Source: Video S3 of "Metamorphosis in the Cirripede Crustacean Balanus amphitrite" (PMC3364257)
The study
The authors follow individual laboratory-reared barnacles by video microscopy, from the cyprid larva cemented to a surface to the juvenile, to describe and time the changes in form. They divide the process into six descriptive phases, from cemented cyprid (1) to juvenile (6). The cyprid has a carapace, antennules, paired compound eyes and a thorax bearing thoracopods.

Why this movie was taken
It gives a side (lateral) view of one specimen from the end of phase 2 to phase 5 (early juvenile). Untreated animals from a laboratory culture were kept in filtered seawater in a Petri dish at room temperature; small rocks or cover-slip pieces were put in some dishes so that cyprids settled in different orientations. Transmitted light on an inverted microscope, no stain or fluorescent marker; single panel after the title card. Frame interval, playback speed and scale are not stated, and no clock or scale bar is visible in the two frames seen.

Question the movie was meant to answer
How do the body's position, movements, shape and outer covering change over this part of metamorphosis, seen from the side?

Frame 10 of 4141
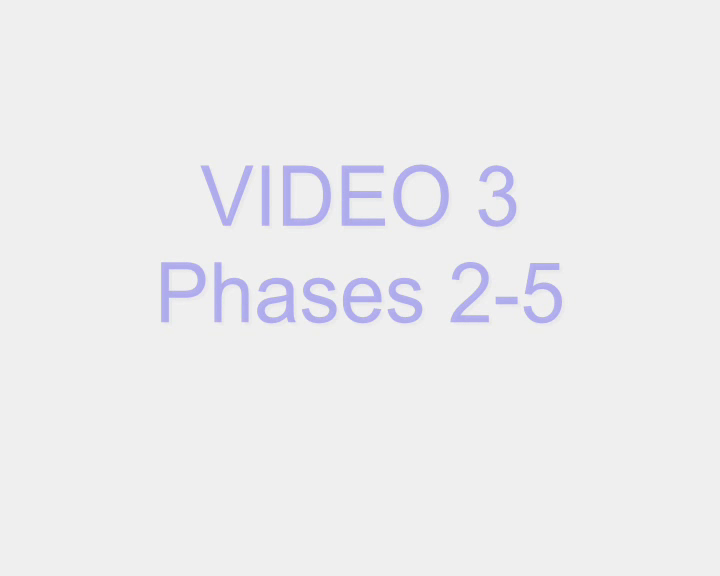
The animal is a barnacle, *Balanus amphitrite*, at the point where a swimming larva becomes a fixed adult. The cyprid does not feed; it lives on stored lipid and has one main task, to find a surface and glue itself down. Its antennules explore and then anchor it, cement glands feed adhesive out through them, the paired compound eyes serve the larva, and six pairs of thoracopods drive swimming, all enclosed in a two-valved carapace.

Once it is cemented, the body has to be rebuilt around that fixed point. From other work on barnacles, the epidermis detaches from the larval cuticle and lays down a new one, the thorax is reoriented so that its limbs, remodelled as cirri, face away from the substrate, the compound eyes are lost, and the carapace is cast off. The mantle beneath then forms the wall plates. As in other crustaceans, ecdysteroids probably drive the moult. Muscle contraction may help to work the body free of its old covering.

The side view should show how tilting, movement, shape change and shedding are ordered. This frame is only the title card, "Phases 2-5", so no animal is visible yet. By the authors' account, filming starts late in phase 2, after permanent attachment.

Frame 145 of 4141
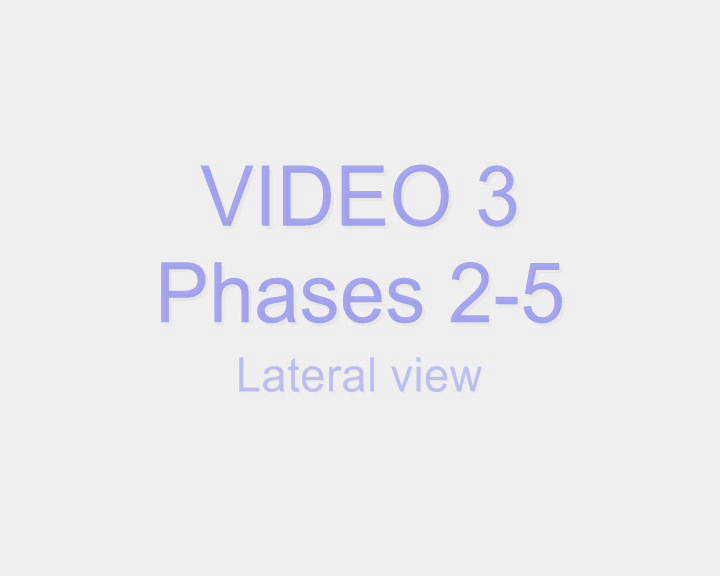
The barnacle has still not appeared, so nothing about its metamorphosis can be read from this interval; the title card only adds "Lateral view" and then fades.

That viewpoint matters for the biology, because a cemented cyprid pivots on its antennules at the front. Seen from the side, the angle between the body and the substrate can be followed directly, along with any lifting of the rear end and any separation of the living tissue from the carapace. From above, raising of the body would be hard to tell from shortening. The animal is unstained, so pigmented eyes, lipid stores and cuticle edges will probably be the most useful landmarks. A clear gap opening beneath the carapace would suggest that the epidermis has let go of the larval cuticle, whereas movement of the whole animal with its carapace would point to muscular pulling or tilting about the attachment.

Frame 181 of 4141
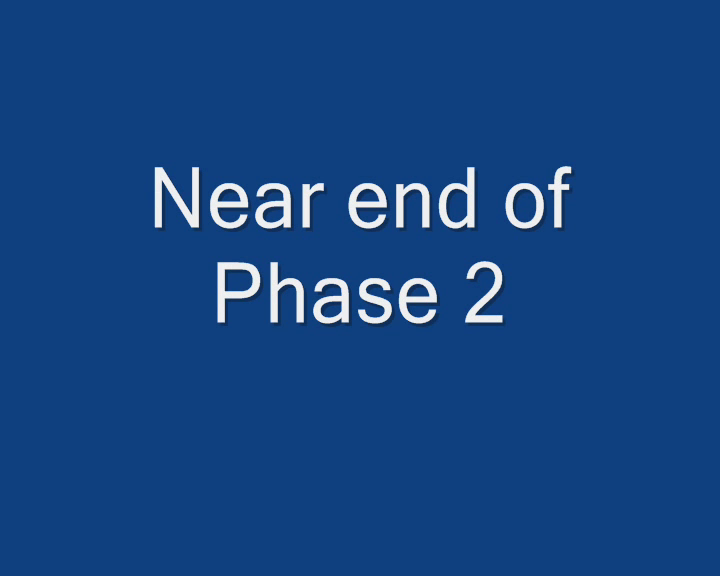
The barnacle is still out of view, so no event can be reported; the new card, "Near end of Phase 2", only says that filming starts late in that phase. By then the cyprid has probably already done much of its hidden remodelling. In accounts of this species, the epidermis separates from the larval cuticle, the swimming muscles break down and the thorax rotates inside the mantle cavity before the body rises and the carapace is shed. An animal that still looks like a cyprid from outside may therefore already be largely rebuilt within.

Antennular muscles are thought to contract and help raise the body, so they would have to keep working while other larval muscles degenerate. If the first images show a gap already open under the carapace, that would support early detachment of the epidermis; tissue still flush against it would suggest that separation is incomplete.

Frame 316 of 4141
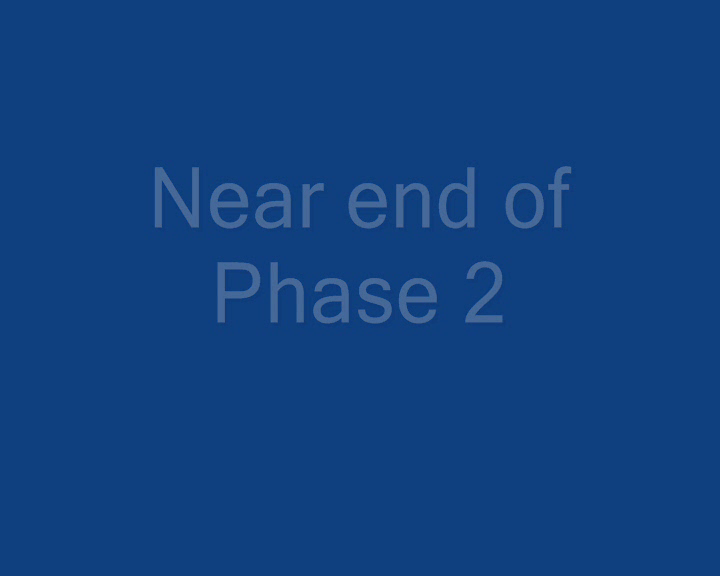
The barnacle has not yet appeared, so its metamorphosis cannot be followed over this interval; the phase card only fades out, and its fading says nothing about how long the animal took.

One point is worth having in mind before the first images. A cyprid late in phase 2 has to stay glued down while nearly everything else is being replaced, so the cemented antennules probably carry the load until the juvenile's own base spreads onto the substrate. In barnacles generally, the old carapace also still shields soft new cuticle at this stage, which would favour keeping it until the body beneath is nearly ready. If the animal first appears with its carapace on and its body already tilted, raising precedes shedding; if it lies flat, the tilt should still be to come.

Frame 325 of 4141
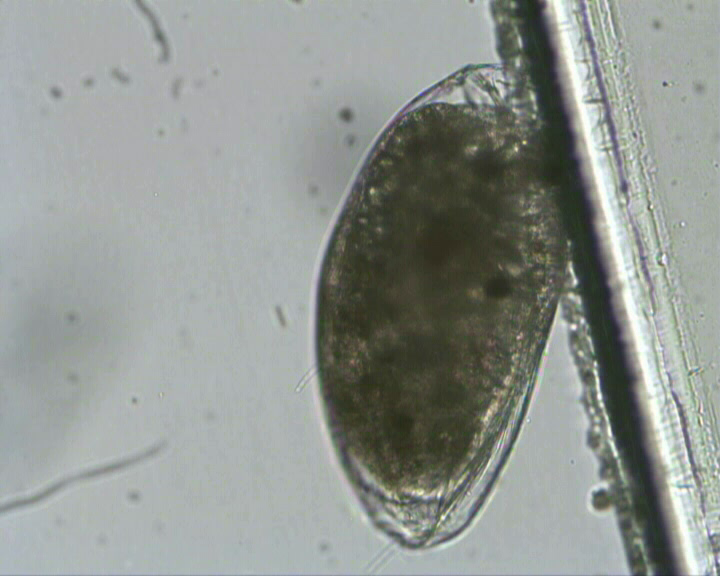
The barnacle is now in view, still inside its complete cyprid carapace and fixed to the substrate along the front part of its underside, while the rear stands clear in the water. Its long axis makes a shallow angle with the surface, so any raising so far is modest; part of that angle may come simply from the cyprid's curved underside.

The dense, opaque body has drawn back from the transparent shell at both ends, leaving clear spaces. This fits the idea that the epidermis has already let go of the larval cuticle there, though along the back the tissue still lies close beneath it. Fine strands running to the rear tip are probably thoracopods and their setae, or their emptied cuticle. The dark round spot toward the underside is probably a compound eye, not yet lost. Grainy contents, probably including stored lipid, hide the internal remodelling. No movement can be judged yet.

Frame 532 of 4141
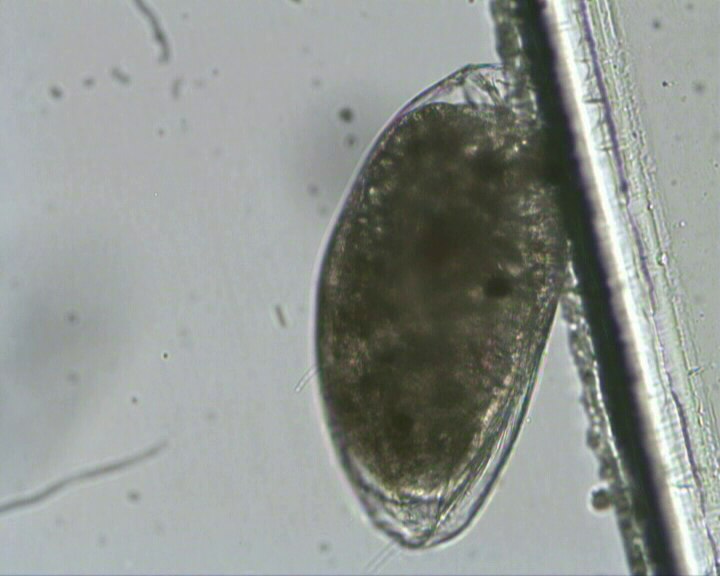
The barnacle holds its position through this interval: the tilt, the clear spaces at both ends, the dark spot taken to be a compound eye and the fine strands toward the rear all stay as they were. Small changes in the grain of the tissue come with a brief refocus, so they are not evidence of internal movement.

The authors' on-screen label reads the scene as "body slightly raised" with "pronounced separation of tissue from carapace". That favours true raising over my earlier alternative that the angle might come only from the curved underside, and it supports the idea that the epidermis has already let go of the old cuticle.

Both states were reached before filming began, so the movie cannot show which came first. New cuticle is probably being laid down beneath the carapace, but the opaque body hides it. Without a known frame interval, this stillness could be a real pause or simply a short stretch of time.

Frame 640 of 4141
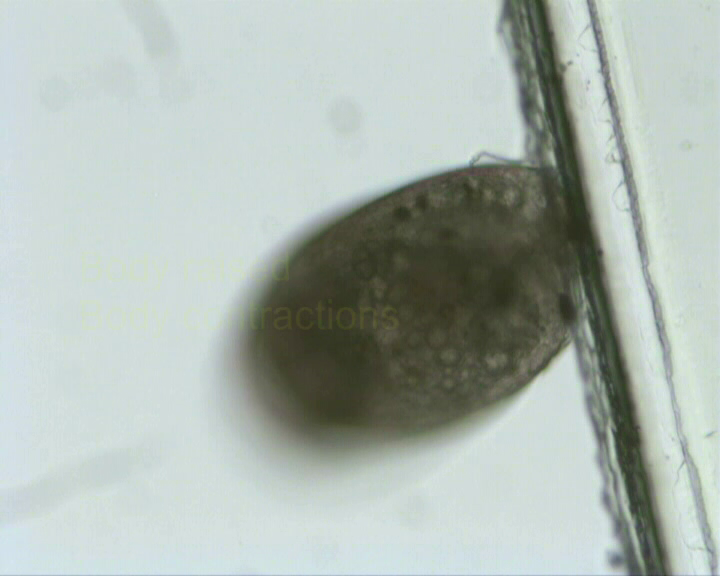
The barnacle has swung up about its attachment and now stands steeply, at roughly 60 to 70 degrees to the substrate, where it had leaned at only about 20 degrees. The film's card puts a 60-minute gap between the two views, so the raising falls within roughly that hour, but its speed and smoothness went unrecorded. Because the attachment stayed in place while the rear moved through a wide arc, this is a pivot. Antennular muscles pulling against the cemented antennules are the likely cause, perhaps helped by fluid pressure shifting as the body contracts.

The label "Body raised, Body contractions" is appearing, but no contraction can be seen yet. The animal also looks shorter; its blurred rear leaves the focal plane, so tilt toward or away from the viewer may explain much of that. Rounded bodies inside are probably lipid droplets, and a dark spot now close to the base may be a compound eye. The clear end gaps are no longer resolved, and shedding of the carapace cannot be judged.

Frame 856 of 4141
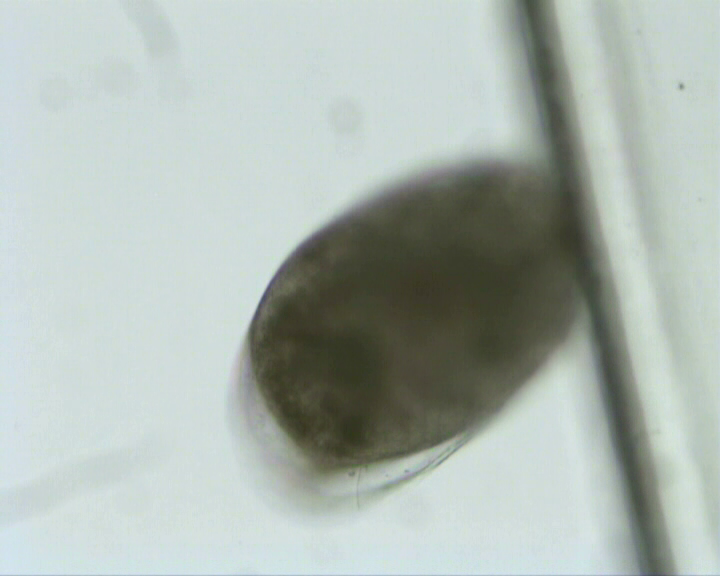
The barnacle is now contracting inside its old carapace. Midway through the interval the tissue shortens toward the attached end, drawing its rear back by roughly a tenth of the visible length and shifting the lipid-like droplets. A clear space opens beneath the carapace along the back, near the substrate, and then closes as the body extends again. Because the outer cuticle there stays put while the tissue moves, this part of the epidermis has probably let go as well. Muscle shortening fits the reversal better than growth would. Repeated pulls could loosen the body from the shell and move fluid into the gap, though only one clear cycle is seen here and its real speed is unknown.

Focusing on the rear then shows the transparent carapace still enclosing the animal, with a wide space around a blunt, angular end of tissue. This settles what was uncertain earlier: the carapace has not been shed, so in this animal raising precedes shedding. The refocus also supports a tilt out of the focal plane.

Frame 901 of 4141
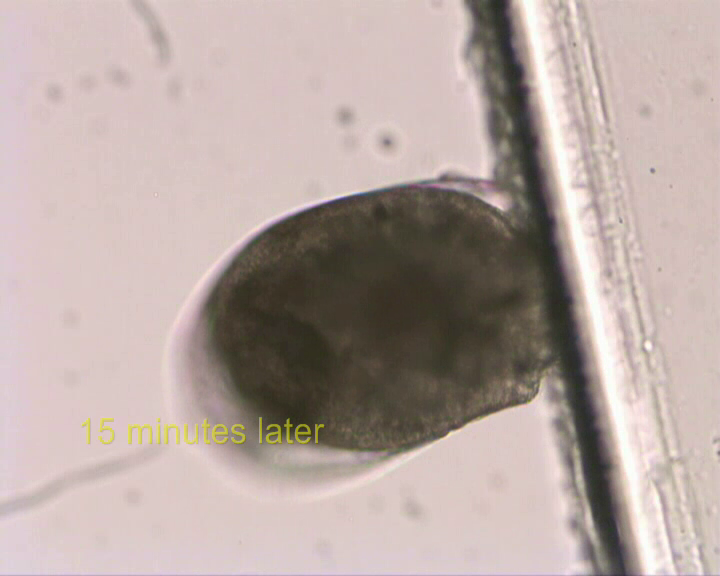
Fifteen minutes on, by the film's label, the barnacle is still inside its carapace but stands more upright: its long axis now lies within a few degrees of a right angle to the substrate, where it leaned by 20 to 30 degrees from that before. Granular tissue reaches the surface, with a blunt lip flaring out on the ventral side where the earlier outline tapered smoothly. This may be a bulge of the body wall during contraction, or the front of the body starting to widen into the juvenile's own base; sharper focus could also account for part of it.

On the dorsal side, near the attachment, a clear pocket separates rounded tissue from a thin strip of cuticle. It lies where a gap opened during the contraction seen earlier, so the animal is probably contracted now too, with the epidermis detached there as well as at the rear. The rear clear space looks roomier, but nothing yet shows the shell sliding off. The short new view is too brief to show a full cycle.

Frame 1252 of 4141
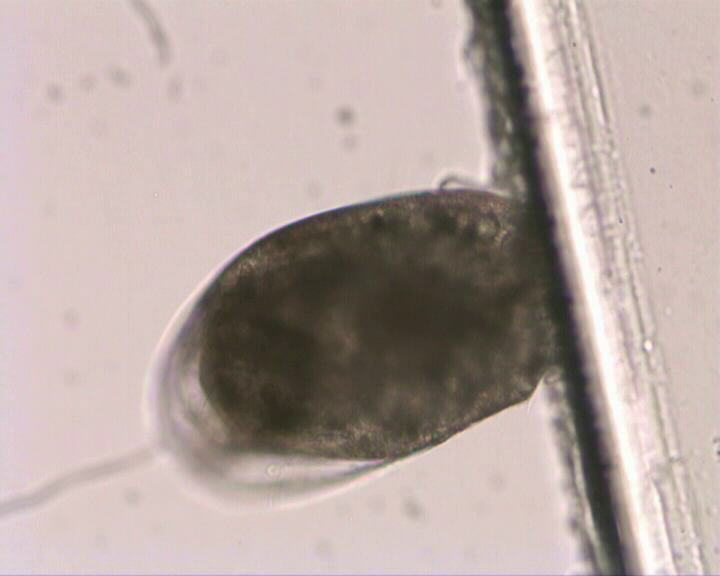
The barnacle relaxes from a contraction early in this interval, holds an extended posture for most of it, then contracts again near the end. As it relaxes, the rear of the tissue and the carapace around it both move away from the substrate, the carapace by about 6% of the animal's length, while the base stays fixed and tissue refills the clear pocket near the attachment. The carapace's travel suggests that it is still mechanically linked to the body, through remaining contacts or trapped fluid, rather than slipping off.

The flared lip becomes less blunt on relaxing, leaving a thin cuticle flap beside it, so it is weaker evidence for a spreading juvenile base. In the late contraction the dorsal pocket reopens as a thin wedge, the rear of the tissue rounds and draws in slightly, and the shell hardly follows. The pocket therefore marks a repeated, temporary pull of the body away from cuticle it has already let go of, and the link to the shell is loose. Folds in the rear space are probably old limb cuticle or setae. The shell remains on.

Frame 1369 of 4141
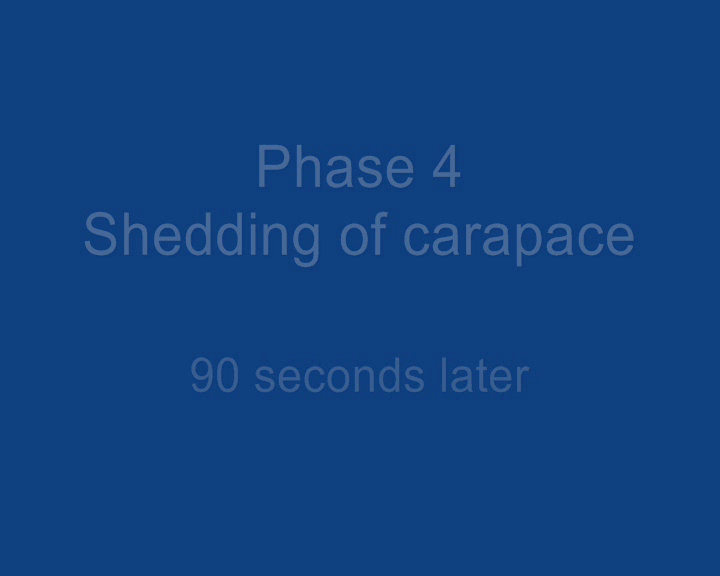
The barnacle is still inside its carapace when last visible, and the authors place the start of the shedding sequence only 90 seconds later, so shedding itself has not been seen. As the view fades, the body's outline beside the attachment changes from an angular lip to a smoother, inward curve. This may be another small contraction, and it further weakens the idea that the lip was a spreading juvenile base, although the darkening image limits that reading.

The short gap matters more. A minute and a half is too brief for much new cuticle or growth, so the juvenile's covering was probably largely ready and the old shell held only by remaining contacts or trapped fluid. Contractions may then break that hold mechanically. If so, the next views should show the carapace moving independently of the tissue, rather than travelling with it as before. Shell and body still moving together would mean that the link persists.

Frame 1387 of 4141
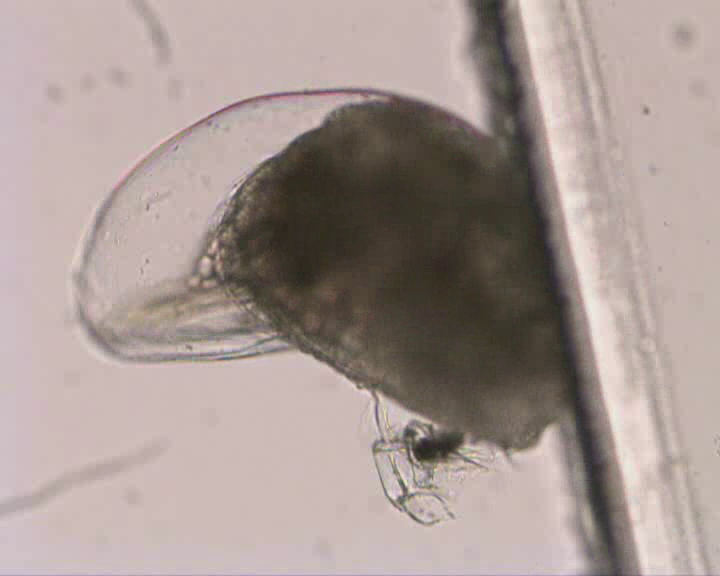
The barnacle is now partly out of its carapace. The rear of the shell is a large empty dome, while the tissue on the ventral side is bare down to the substrate. The shell still hugs the back near the base, so the body has probably emerged through the ventral gape between the valves. Part of the carapace has thus been displaced from the tissue, as I expected, although it has not come free and the decisive slip fell in the unrecorded 90 seconds.

Beside the exposed underside hangs a hollow, jointed cuticle, probably from an antennule, with a dark mass that is probably a cast-off compound eye. If so, at least part of one antennule no longer carries load. The body now looks broad where it faces the substrate, but a side view cannot show how much of that face is glued: in the authors' dorsal film of another specimen the new juvenile is labelled as attached in the centre only. Pale folds inside the dome are probably old thoracic limb cuticle. No contraction is visible yet.

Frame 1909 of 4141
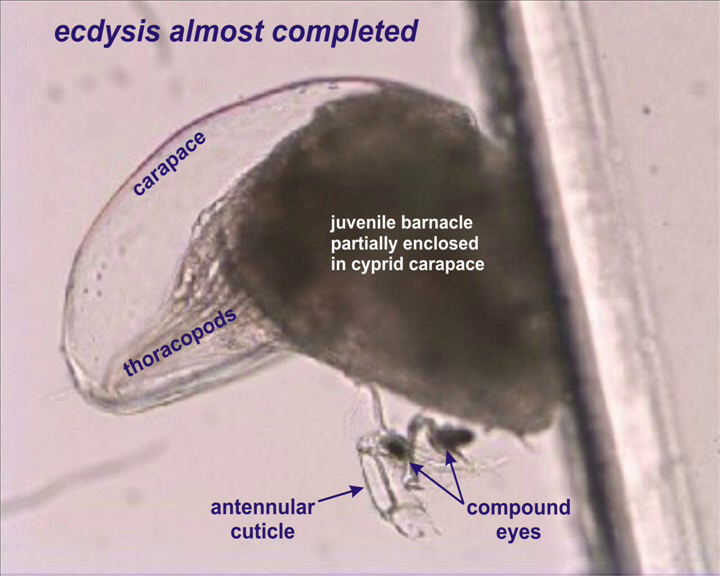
The juvenile barnacle is working itself out of the carapace with repeated contractions. The body shortens toward the substrate, its rear rounds off and its ventral side bulges near the base, then it extends again, several times over. The shell is drawn in and pushed out with it, so some link persists, probably along the back and through the limb cuticle. On the fuller extensions, wrinkled, beaded material stretches out between the tissue and the limb cuticle; at the final one the shell reaches slightly farther out and is tilted ventrally. When the body contracts, this material is hidden again and the rear shows a smooth, clear rim instead. Near the dorsal base, the body outline now makes a step where the shell had run smoothly to the substrate, perhaps because that edge is lifting.

The authors' labels confirm the antennular cuticle and identify both compound eyes, now outside the body as larval organs being discarded. The attachment holds throughout, giving the contractions something to pull against, though whether new base or old antennule tips carry the load is not visible. "Ecdysis almost completed" fits a shell still hanging on; the labelled thoracopods are probably emptied larval limb cuticle.

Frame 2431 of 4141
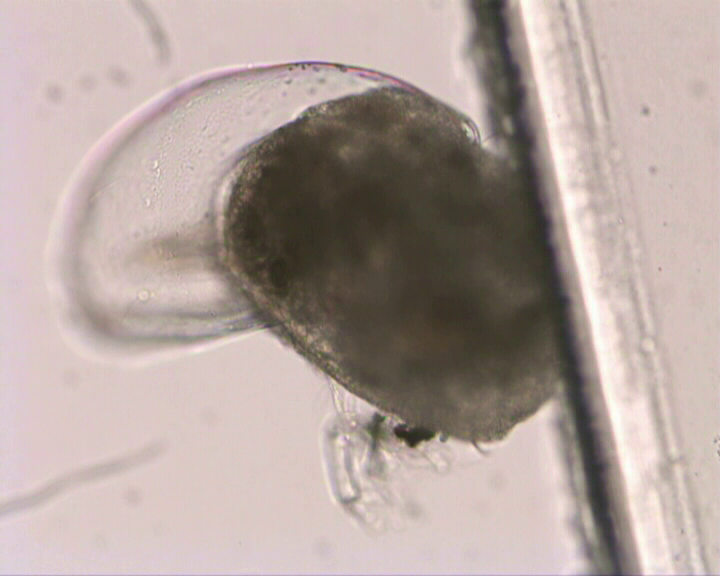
The juvenile keeps cycling between shapes without throwing off the carapace. Its rear rounds up and its ventral side swells near the base, showing a smooth, clear rim; then a wrinkled, beaded bulge comes out at the rear, and goes back in when the body contracts again. The bulge runs straight into the limb cuticle, so it is probably the bases and lining of the old thoracic limbs, drawn partly out as the body extends and taken back as it rounds up. The smooth rim is a separate part and probably belongs to the juvenile's own wall around its future opening.

The shell swings dorsally, then partly back, so the ventral tilt I took as possible progress was at least partly reversible posture. For a time the limb cuticle projects from the middle of the rear rather than along the ventral rim, which suggests it is being dragged with the shell. A clear cuticle edge at the dorsal base hints at loosening, though focus also changes. The eyes and antennular cuticle shift as the ventral surface moves, so they remain tethered. The attachment stays fixed.

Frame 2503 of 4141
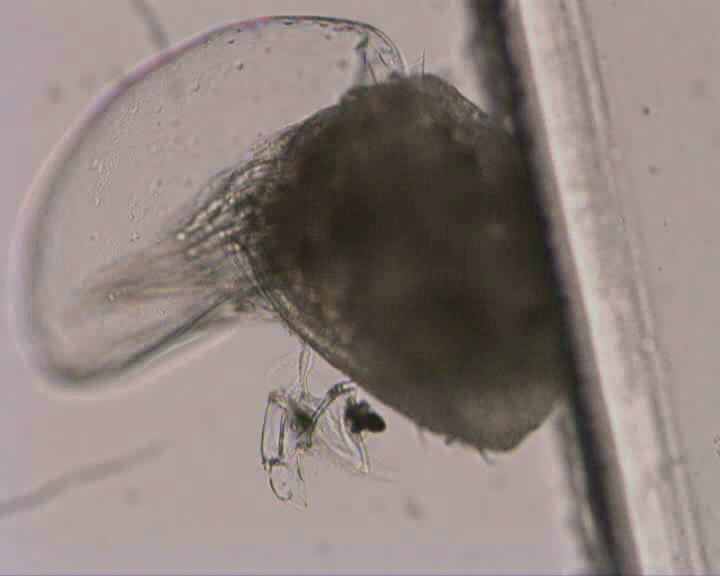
The juvenile is nearly free of its carapace, which now hangs on mainly at the rear. Before the view fades, the body extends once more and the shell comes outward and tilts ventrally, bringing the limb cuticle back into focus beyond a smooth, clear rear rim. After the cut, the shell's dorsal front edge has lifted away from the base and ends in a crumpled, curled margin beside the tissue. The whole shell has also moved outward while the base stayed put. This supports my hint that the dorsal link was loosening, but the release itself fell across the cut, over a time not given in these frames.

Wrinkled, beaded strands again run from the rear of the body into the limb cuticle, as in the earlier bulge. They are probably old thoracic and mantle lining being drawn out through the future opercular opening. The eyes and antennular cuticle hang farther from the ventral surface, still tethered by thin strands. Fine bristles on the exposed body near the base are probably juvenile setae, which would mean the new cuticle is already formed.

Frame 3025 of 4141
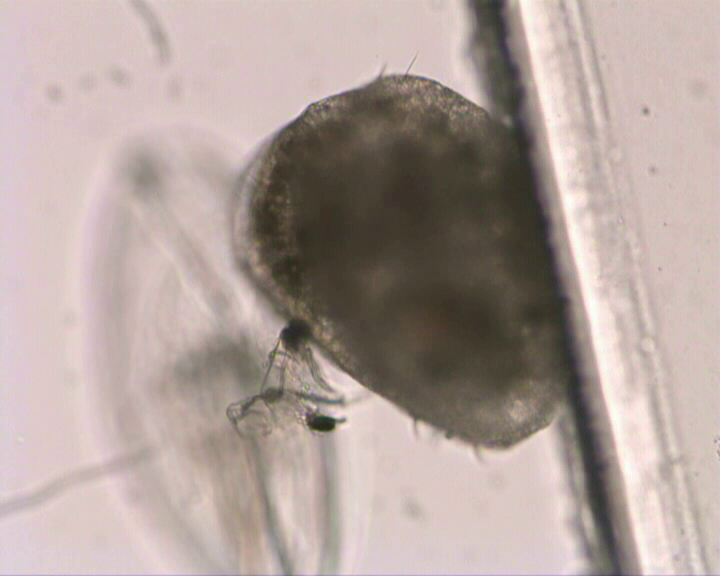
The juvenile has now pulled its rear out of the carapace and the old thoracic limb cuticle. Its repeated shape changes rock the shell ventrally, dorsally and ventrally again. On the dorsal swing, the body is extended and wrinkled strands stretch between it and the limb cuticle; after the next ventral swing, the limb cuticle lies as a complete tapered bundle inside the shell, its frayed bases separate from the tissue, and the beaded material is gone from the body. The strands therefore belonged to the cast cuticle. The body probably works as a fluid-filled sac, with muscle shortening against the fixed attachment dragging the lining out.

The shell then settles ventrally and out of focus. The eyes and antennular cuticle still cling to the ventral surface, and a thin, wrinkled film runs from the shell's open edge toward them, so the shell is probably still held indirectly through that debris. The authors' "1 minute later" label also suggests that the dorsal release took no more than about a minute. The exposed body is smooth, bristled and clear-rimmed at the rear, consistent with new cuticle already in place.

